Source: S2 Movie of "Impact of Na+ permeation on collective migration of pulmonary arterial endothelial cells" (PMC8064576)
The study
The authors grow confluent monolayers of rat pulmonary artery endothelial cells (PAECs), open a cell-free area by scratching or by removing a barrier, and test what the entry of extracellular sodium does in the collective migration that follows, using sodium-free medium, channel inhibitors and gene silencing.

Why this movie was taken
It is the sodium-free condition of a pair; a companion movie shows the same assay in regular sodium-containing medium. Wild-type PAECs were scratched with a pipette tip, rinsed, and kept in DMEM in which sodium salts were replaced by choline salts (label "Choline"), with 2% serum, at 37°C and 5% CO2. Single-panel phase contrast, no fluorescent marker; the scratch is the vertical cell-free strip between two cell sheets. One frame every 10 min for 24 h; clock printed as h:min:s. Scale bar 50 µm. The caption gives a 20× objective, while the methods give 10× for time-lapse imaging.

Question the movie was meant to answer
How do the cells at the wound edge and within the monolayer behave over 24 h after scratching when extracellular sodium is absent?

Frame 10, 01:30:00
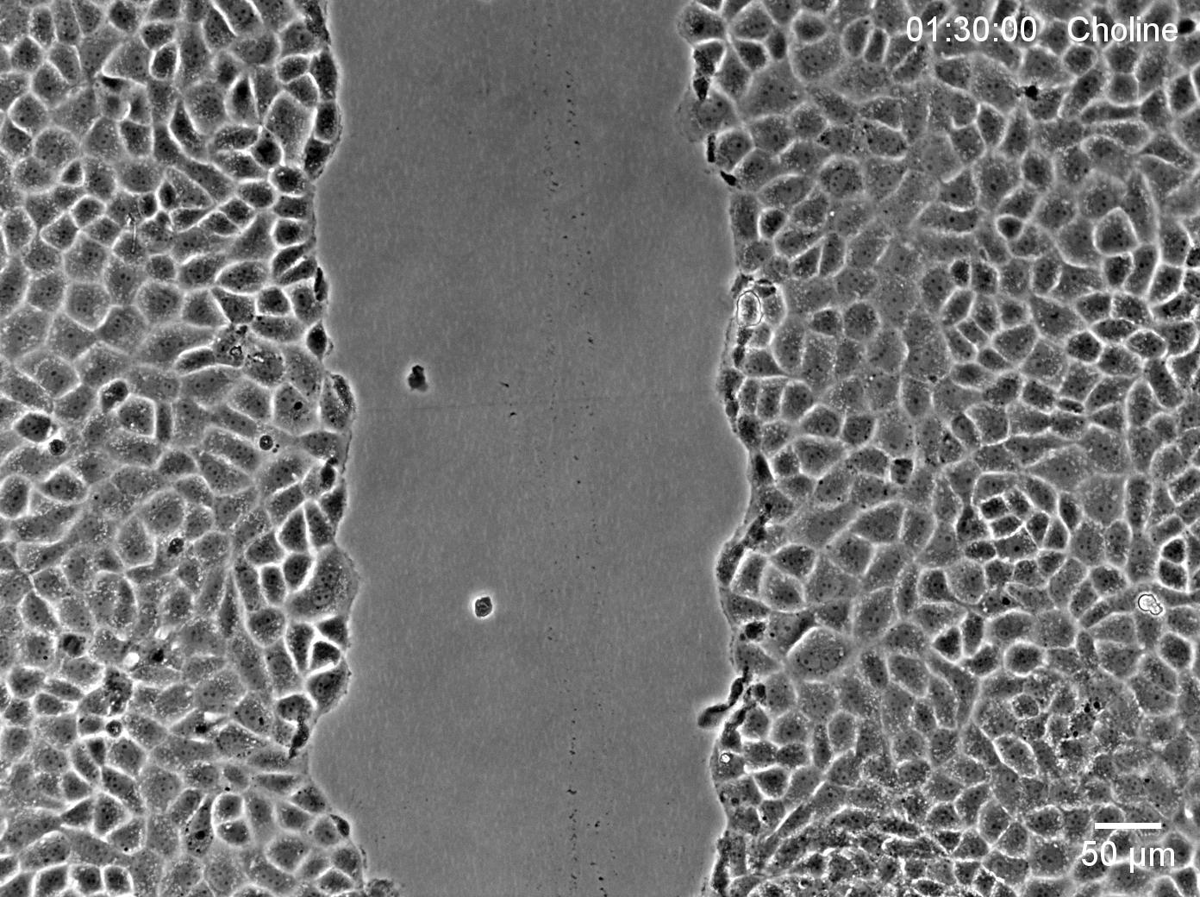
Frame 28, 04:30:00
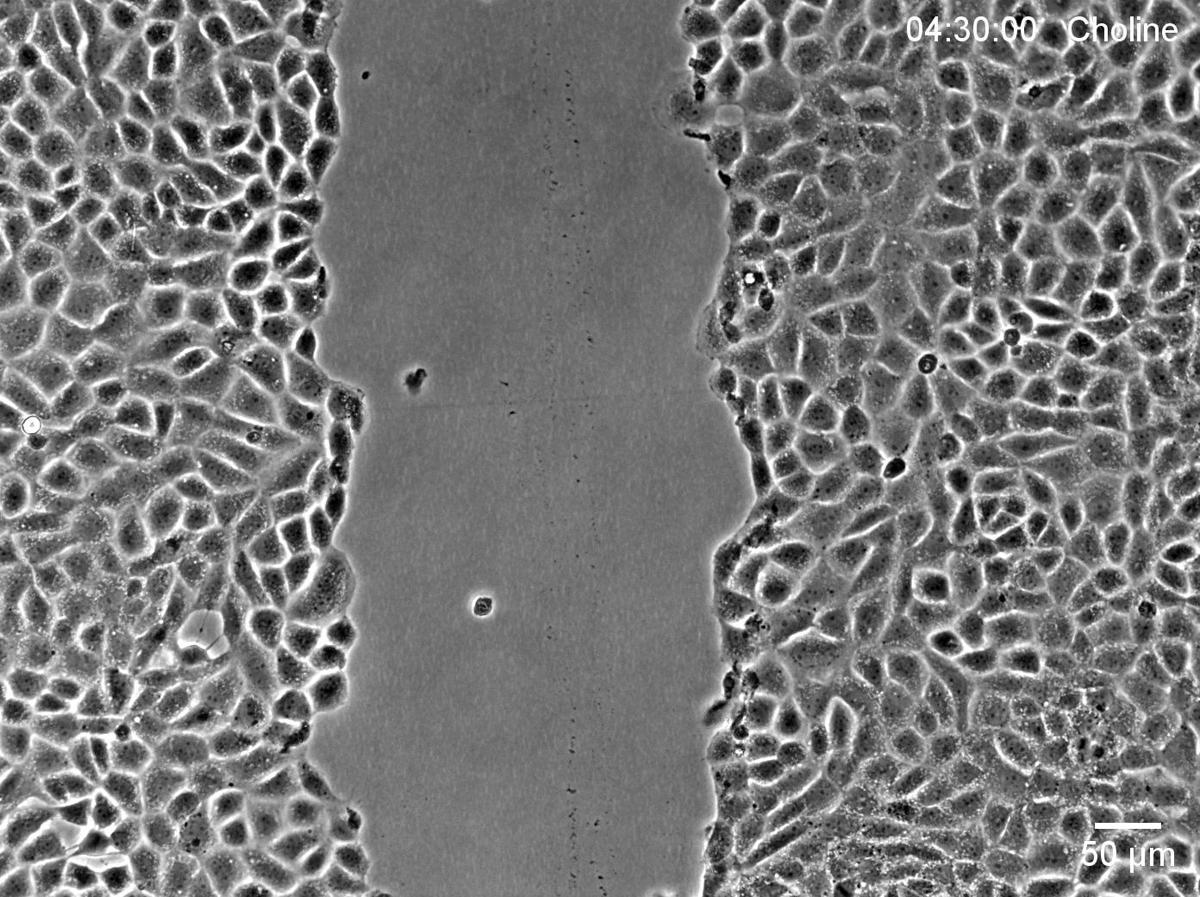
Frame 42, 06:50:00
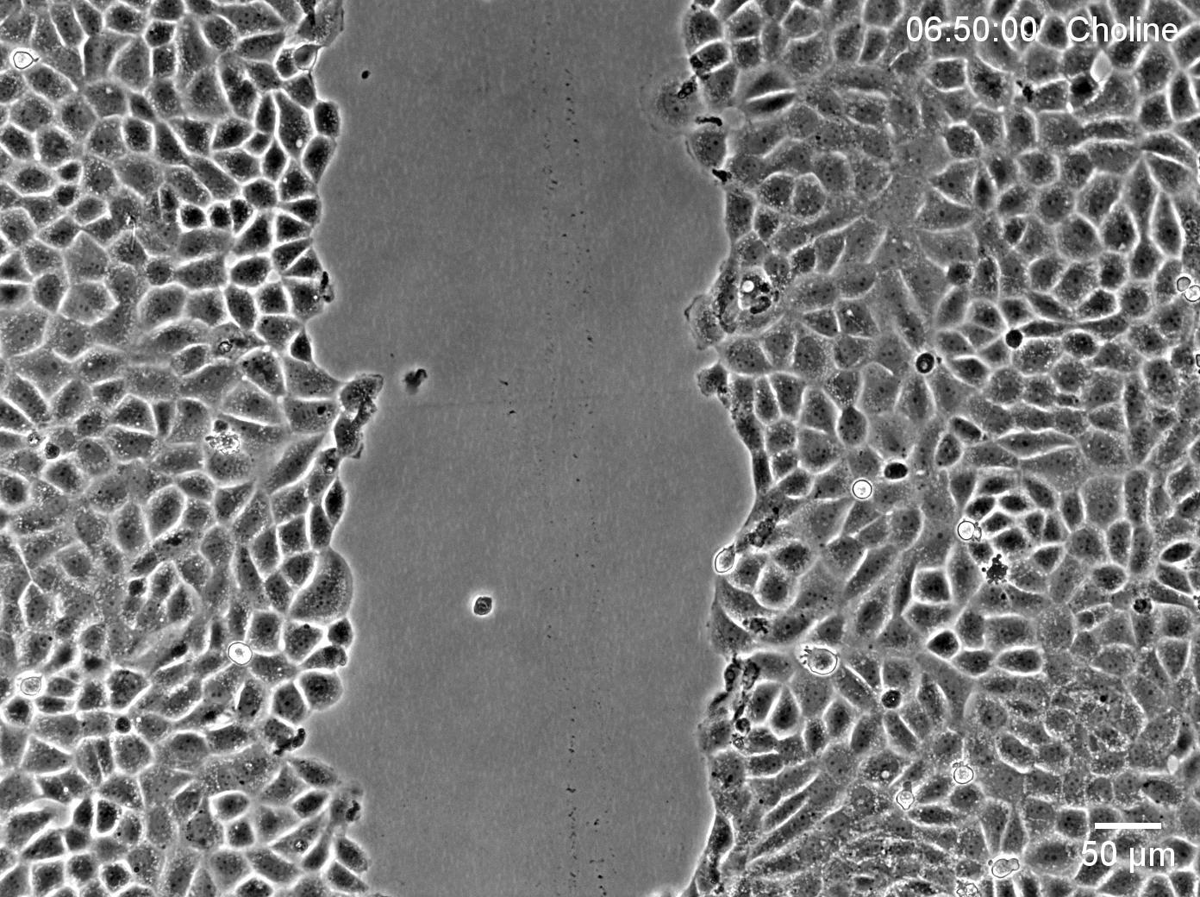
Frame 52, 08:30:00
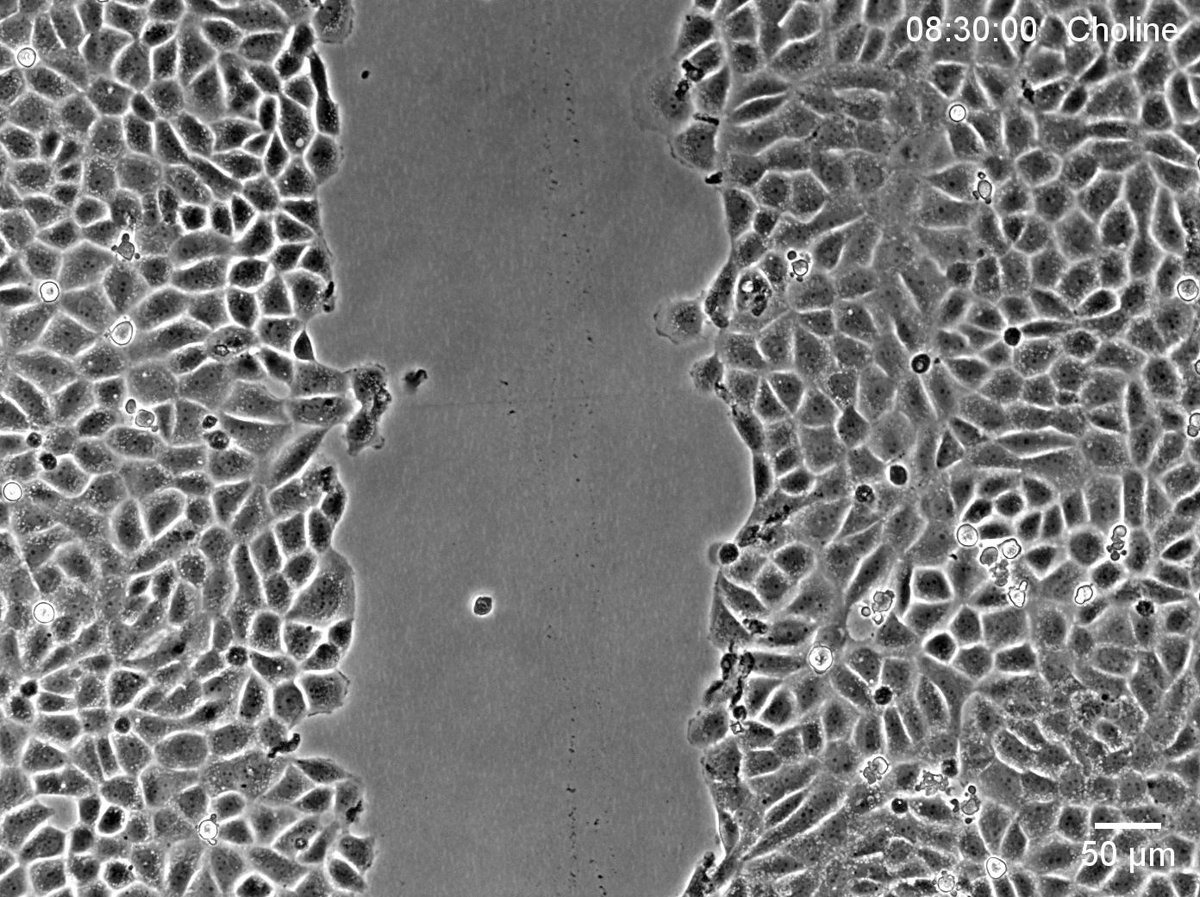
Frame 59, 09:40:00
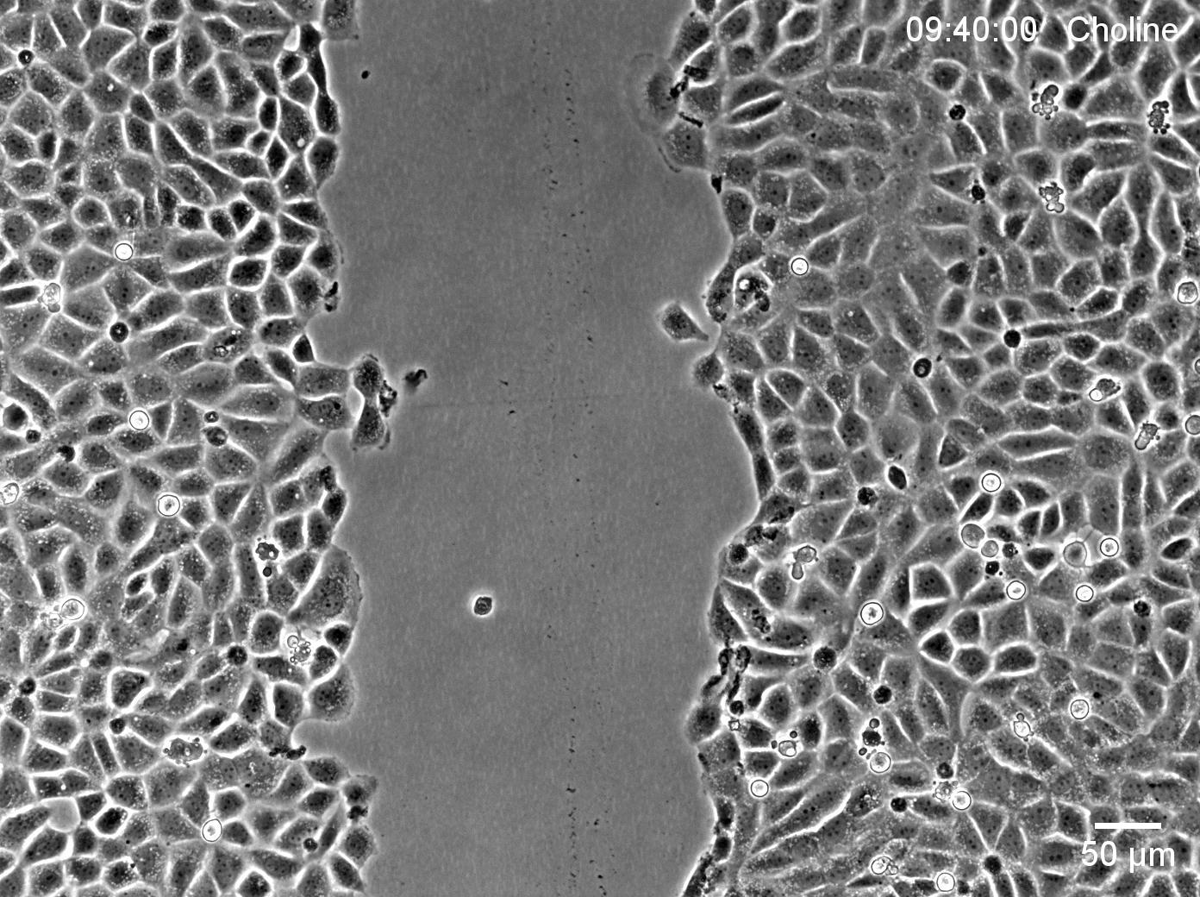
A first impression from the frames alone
The one cohort that keeps advancing comes out of a patch of flat, low-contrast cells already present hours before. Seen: most of both margins stall, but one stretch creeps forward for 24 h (about 80 µm ahead of the cut by the notes). By about 02:00-04:30 the sheet behind it already holds a patch of broad, flat cells with faint borders, while cells elsewhere become dark, compact and brightly outlined. Later the patch is a file of large cells elongated toward the wound, with relatively few swollen cells. Inference: these cells escaped the general compaction, kept their junctions and adhesion, and so pulled together. If so, resistance to contraction, rather than a leader cell, decides where collective movement survives low sodium. Local density, residual matrix or chance would also fit in a single field.

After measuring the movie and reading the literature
Advancing finger sits before a pre-existing faint patch
In one sodium-free wound movie, the single stretch of wound edge that clearly kept advancing (one finger) lies in front of a patch of faintly outlined cells present from the first frame, but a leader-like cell was at its tip from early on, so this one case cannot say which of the two mattered.

The tests that could decide this are missing: replicate choline fields, force or junction measurements, and a systematic count of leader cells. What follows is one finger and one patch in one field.

In the sodium-free movie most of the wound edge slows almost to a stop. Of 24 stretches along both edges, two neighbouring ones at the upper right advanced 74 and 86 µm; seven advanced 26-36 µm and fifteen 16 µm or less. The first reader is right that unusual tissue lies behind the advancing stretch: its borders are fainter than in 97-99% of comparable, overlapping windows. The patch is older than thought. It is faint at the first frame and stays so, while 6 of 6 other regions become more strongly outlined, a lasting rise not seen in the Na+ movie. Its cells are not measurably broader.

The movement looks like an ordinary finger. Displacement is largest at the tip and falls to near zero about 250 px (190 µm) back, near the rear of the patch. A lamellipodium is present at the tip by 00:30 and large by 02:00; other cells later take over. So 'rather than a leader cell' is not supported: patch and leader coincide here and cannot be separated.

Evidence cuts both ways. For the patch: four of its five edge bins are the four fastest of 15 on that side. Against it: away from the finger those bins moved 40, 8 and 31 µm, far less than 77-79; on the left edge equal contrast went with 48, 3 and -2 µm; and an ordinary-contrast block lower down moved about 25 µm while its debris-lined edge hardly advanced. Against the leader alone: of three lamellipodial edge cells I noticed, only one led a cohort. Across four margins in two movies, fainter tissue goes with more advance, but only 1 of 16 shift tests falls below 0.05.

The paper reports fewer lamellipodia, detachment and gaps in choline; its Fig 3A appears to include this margin without marking the cohort. It cites work that choline increases F-actin along cell borders, which might explain the rising contrast; that is inference. That tissue behind the edge differs before a leader appears is known in epithelia, where it pulls harder, and endothelial leaders with aligned followers are known too.

Verdict: a real patch and a real finger, one of each; most simply a finger with a leader in an already uneven monolayer. Contraction, adhesion and cause are untested.

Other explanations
1) First reader's version, that resistance to contraction rather than a leader decides the site (about 17%). For: the patch escapes the contrast rise seen in 6 of 6 other choline regions and lacking in Na+; flow ends near the patch's rear; four of the five right-margin bins in front of the patch rank in the top four of 15 for advance (77, 79, 40, 31 µm; the fifth is 8 µm). Against: a leader-like cell from 00:30; the lower half of the patch is as faint as the upper half, yet its three bins moved 40, 8 and 31 µm, not 77-79; some of the 31 µm may be loose single cells (inference); tissue there moved a median 11 µm; an ordinary-contrast block at rows 650-800 moved 25 µm; on the left, bins of equal contrast (37, 37, 39) moved 48, 3 and -2 µm. Contraction was never measured.
2) Chance meeting of one finger and one patch (about 18%). For: n=1; 15 of 16 shift tests not below 0.05. Against: rho has the same sign on 4 of 4 margins.
3) The finger thins the tissue and makes the patch (about 3%). Against: patch present at frame 1.
4) Optical artefact (under 3%). Against: map correlation with the Na+ movie 0.08; stable within the movie, 0.75 and 0.58.
5) Edge debris or scratch injury holds back other stretches (remaining ~5%). Debris lines the stalled lower edge, but debris also rides with the finger.

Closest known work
Nearest: PMC6110746 (opened, passages). In MDCK and HaCaT sheets, cells 2-6 rows behind a future leader show higher traction, stress and shape index before the leader appears. Same: a difference in the tissue behind the edge goes with where a finger forms. Differs: epithelium, normal sodium, forces measured, and more contraction behind leaders, opposite to the reader's inference.
PMC4776176 (opened, passages): HUVEC leaders with lamellipodia, follower alignment decaying over about 250 µm. Same: leader at tip, backward decay. Differs: normal medium, no prior patch.
PMC8064576 (source, read in part): fewer lamellipodia and poorer adhesion in choline.
Left as new: one choline field in which a patch, faint at the first frame, does not gain border contrast and lies behind the one advancing finger.

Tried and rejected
Cell size: patch cells not larger. Fewer dark round bodies: within range. Fixed optical defect: rejected. My own earlier claim that the lower half of the patch lies behind a 'stalled' edge was too strong: only 1 of its 3 bins (8 µm) is stalled; the others rank third and fourth of 15. Na+ margins fail at frame 145 when the gap closes, so frame 113 was used. Flow arrows inside the empty gap were ignored; sheet flow was checked by template tracking. Na+ flow map viewed, not quantified.

